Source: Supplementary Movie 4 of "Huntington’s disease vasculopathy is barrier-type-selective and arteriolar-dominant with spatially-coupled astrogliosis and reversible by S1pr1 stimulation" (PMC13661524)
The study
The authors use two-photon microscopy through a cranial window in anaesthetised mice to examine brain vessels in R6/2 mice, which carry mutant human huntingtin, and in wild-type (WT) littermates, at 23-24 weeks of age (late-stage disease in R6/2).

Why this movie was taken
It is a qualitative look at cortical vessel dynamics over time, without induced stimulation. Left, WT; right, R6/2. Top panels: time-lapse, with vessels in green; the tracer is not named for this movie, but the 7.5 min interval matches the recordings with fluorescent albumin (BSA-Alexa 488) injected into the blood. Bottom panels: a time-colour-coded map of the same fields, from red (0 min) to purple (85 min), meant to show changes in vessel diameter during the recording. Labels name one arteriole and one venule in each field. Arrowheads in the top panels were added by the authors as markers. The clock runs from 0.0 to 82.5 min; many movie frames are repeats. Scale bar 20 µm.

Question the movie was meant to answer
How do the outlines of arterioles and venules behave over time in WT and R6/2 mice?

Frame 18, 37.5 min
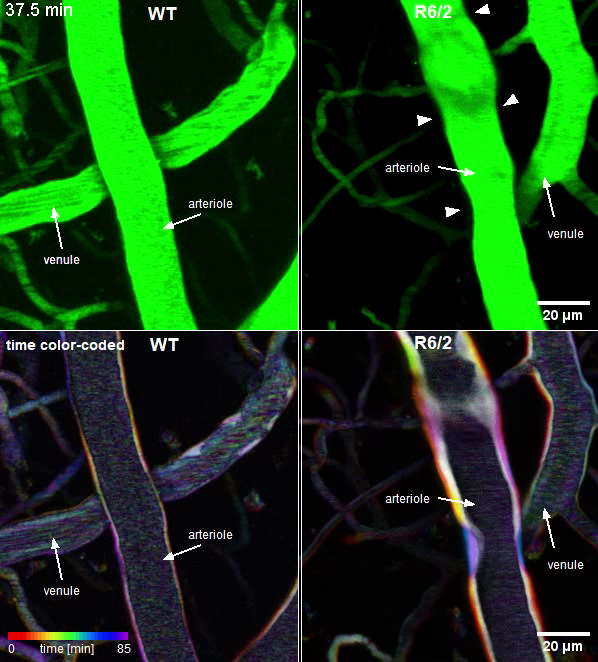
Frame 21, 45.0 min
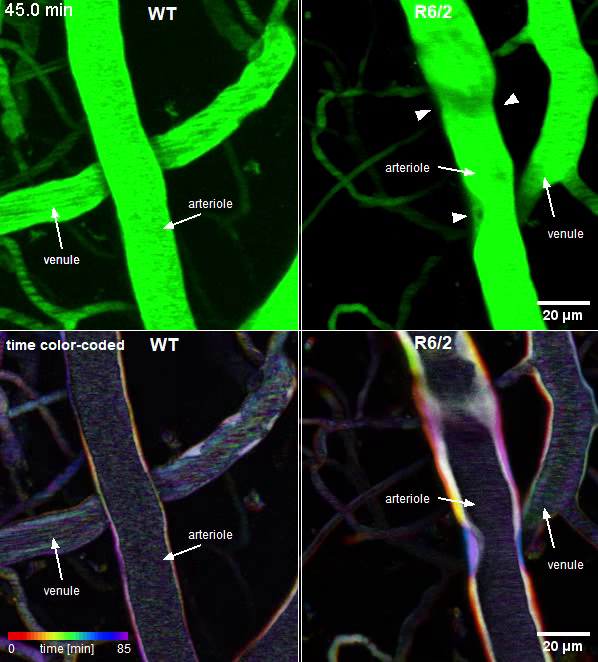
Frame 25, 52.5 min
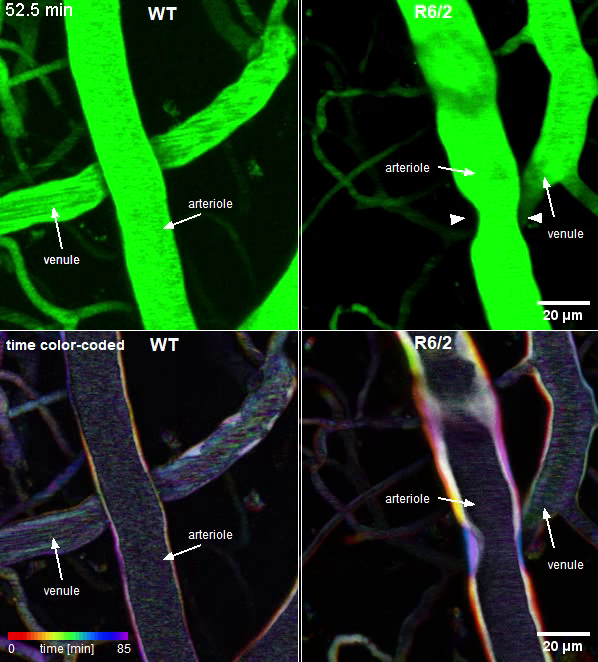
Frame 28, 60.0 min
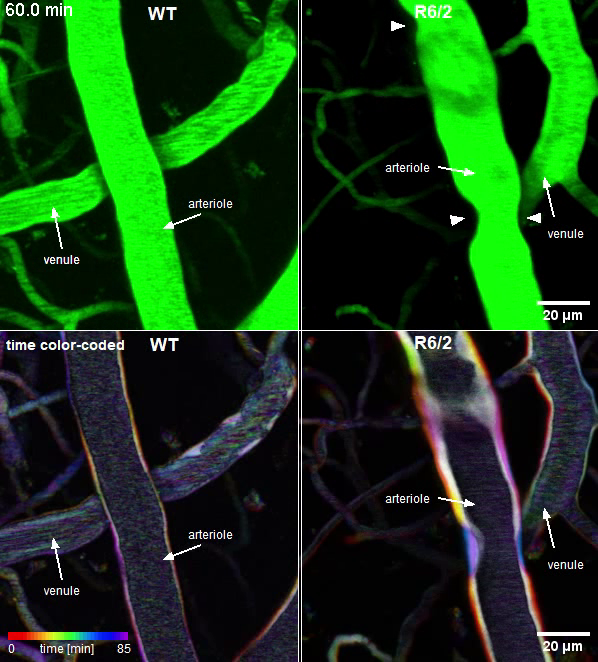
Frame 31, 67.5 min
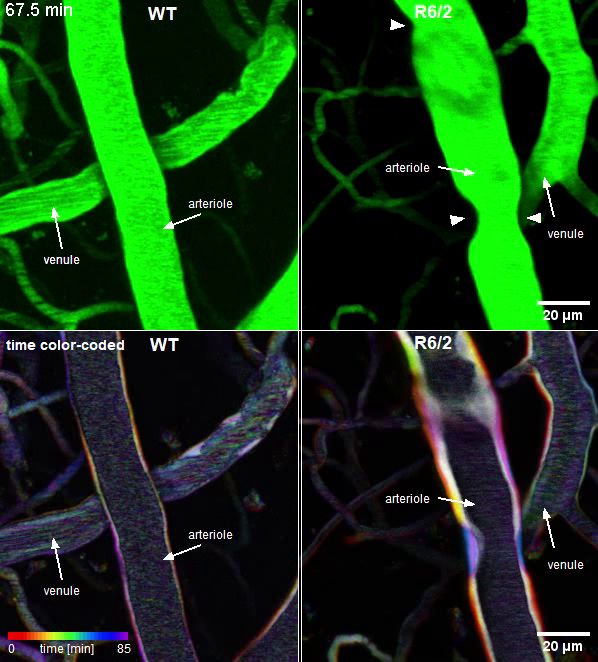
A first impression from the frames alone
A few micrometres of one arteriole hold a contraction for 45 min while both neighbouring segments dilate. Seen: the waist is present at all seven time points from 37.5 to 82.5 min, with crisp inward-curving walls from 52.5 min. The wall above it and the trunk below it both become wider than at 0 min. The waist ends about 20% narrower than at the start. Known: healthy cortical arterioles usually relax or contract fairly evenly over this length because wall cells are electrically coupled. Inference: a small group of smooth muscle cells probably keeps tone that its neighbours lose. A stiff or matrix-bound ring that simply cannot dilate would explain part of the contour, but not the loss of width below baseline. The WT arteriole shows nothing similar.

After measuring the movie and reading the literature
A short arteriole waist narrows and stays narrow
In the one Huntington's-model arteriole shown, a roughly 13 micrometre stretch narrowed by about a quarter and was still narrow at every later scan while the vessel on either side widened; the authors had already marked this constriction but did not measure it.

The deciding tests of mechanism (smooth-muscle calcium, a vasodilator, a wall label, raw z-stacks) cannot be run on this movie, and the count is one R6/2 arteriole against one WT arteriole.

The waist itself is real. About 13 µm of the R6/2 arteriole was 19.6 µm wide at the start, widened with the rest of the vessel to 21.4 µm at 30 min, dropped to 16.4 µm at 37.5 min, and measured 15.0-15.3 µm at all five scans from 52.5 to 82.5 min. Over those scans both flanks widened, to about 24 and 25 µm. A waist index compares each point with the vessel on either side: it reached 0.63 in R6/2 and never fell below 0.92 in WT. Drift is under 1 µm. The R6/2 venule has no waist.

The first reader's account needs correction. The waist is present in 7 of 7 scans over 45 min, but the flanks were at baseline at 37.5 and 45 min, so opposite behaviour spans 30 min. The site did not retain tone its neighbours lost; it dilated with them, then narrowed. The dent is lopsided: 6.4 µm on the left and 3.0 µm on the right against the flanks. At 45 min a half-bright shelf mixes two shapes.

A local active contraction explains this best. Dilation followed by loss of width below baseline argues against a passive ring, and both walls moved in at onset. Local confinement alone is not abnormal: induced contraction spreads little along normal pial arterioles. Against it, the left-sided bias near a dim side branch leaves room for an outside push or tether, since plasma dye shows lumen and not wall. Scans 7.5 min apart cannot show unbroken contraction.

Another site on the same arteriole narrowed to 10.7 µm at 15 min and had reopened by 22.5 min, so events on one vessel differ in duration.

The paper already reports spontaneous constrictions of R6/2 pial arterioles and marks this waist in the movie and Response Figure 7. It declines quantification and calls the events temporary. Persistence and flank dilation are visible but unstated in the passages I found. Constriction of similar size for over an hour follows seizures, and focal pial spasms follow subarachnoid haemorrhage. This is a further case of a known kind. Movie 3 gives no repeat but is a weak test. No genotype claim follows.

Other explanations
1. Off-centre push or tether (perivascular cell, endfoot, side branch) as the flanks expand: about 13%. For: left-sided dent; a dim forked branch meets or passes beside that wall at y about 235, a few µm below the waist centre. Against: no dent at 30 min when the vessel was wider there; both walls moved in at 37.5 min; lower-left capillaries moved away from the vessel. Untested: dye does not show such a body.
2. Passive stiff or matrix ring: about 4%. For: constant 15 µm while flanks widen. Against: dilation at 30 min and loss of width below baseline.
3. Display, focus or projection artefact: about 6%. For: saturation, unstated projection for this movie, half-bright shelf at 45 min. Against: five later scans agree, three thresholds agree apart from one point, neighbours in the same image behave oppositely.
4. Local clot or adherent cell excluding dye: about 4%. For: one-sided shelf at 45 min. Against: smooth tapers and a two-sided dent.
5. Laser- or window-induced focal spasm: about 5%; a contraction, but not spontaneous. High two-photon power can constrict control arterioles, reported with vessel damage and widespread constriction. Laser power here not known to me; no leak visible.
Seizure or spreading depolarisation as a trigger is untested.

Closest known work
Nearest: PMC13661524 (source, passages opened): same vessel and constriction, marked as spontaneous. Left as new: width, persistence over 7 scans, opposite behaviour of the flanks over 5 scans.
PMC7566700 (passages opened): after induced seizures penetrating arterioles stay constricted over 1 h (-24% at 4500 s) with raised smooth-muscle calcium. Same size and duration; differs: induced, single focal plane, length along the vessel not examined.
PMC8395146 (passages opened): focal pial microvasospasms (pearl-string, bottleneck, global) 3 h after subarachnoid haemorrhage. Same kind of focal constriction; differs: blood-induced, compared before and after only.
PMC9481242 (passages opened): optogenetic focal constriction with spread of about 25-75 µm in pial arterioles; differs: induced and brief.
PMC6971292 (passages opened): sphincters on branches of penetrating arterioles; here the parent vessel narrows.
PMC11406265, PMC12096159 (search openings only): upstream constriction after capillary injury; vasomotion loss in amyloid angiopathy.

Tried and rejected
- Stiff non-dilating ring: disfavoured by 21.4 µm at 30 min and -23% later.
- Retained tone: rejected, the site dilated first.
- Purely one-sided dent: rejected on re-measurement; 6.4 µm left and 3.0 µm right against the flanks.
- Drift: under 1 µm.
- Threshold: three thresholds agree, apart from one point at threshold 60.
- WT waist: index never below 0.92, same code finds 0.63 in R6/2; rows y 148-185 unmeasured.
- Repeat in Movie 3: not found, weak test.
- Precapillary sphincter: those lie on the branch, not the parent.

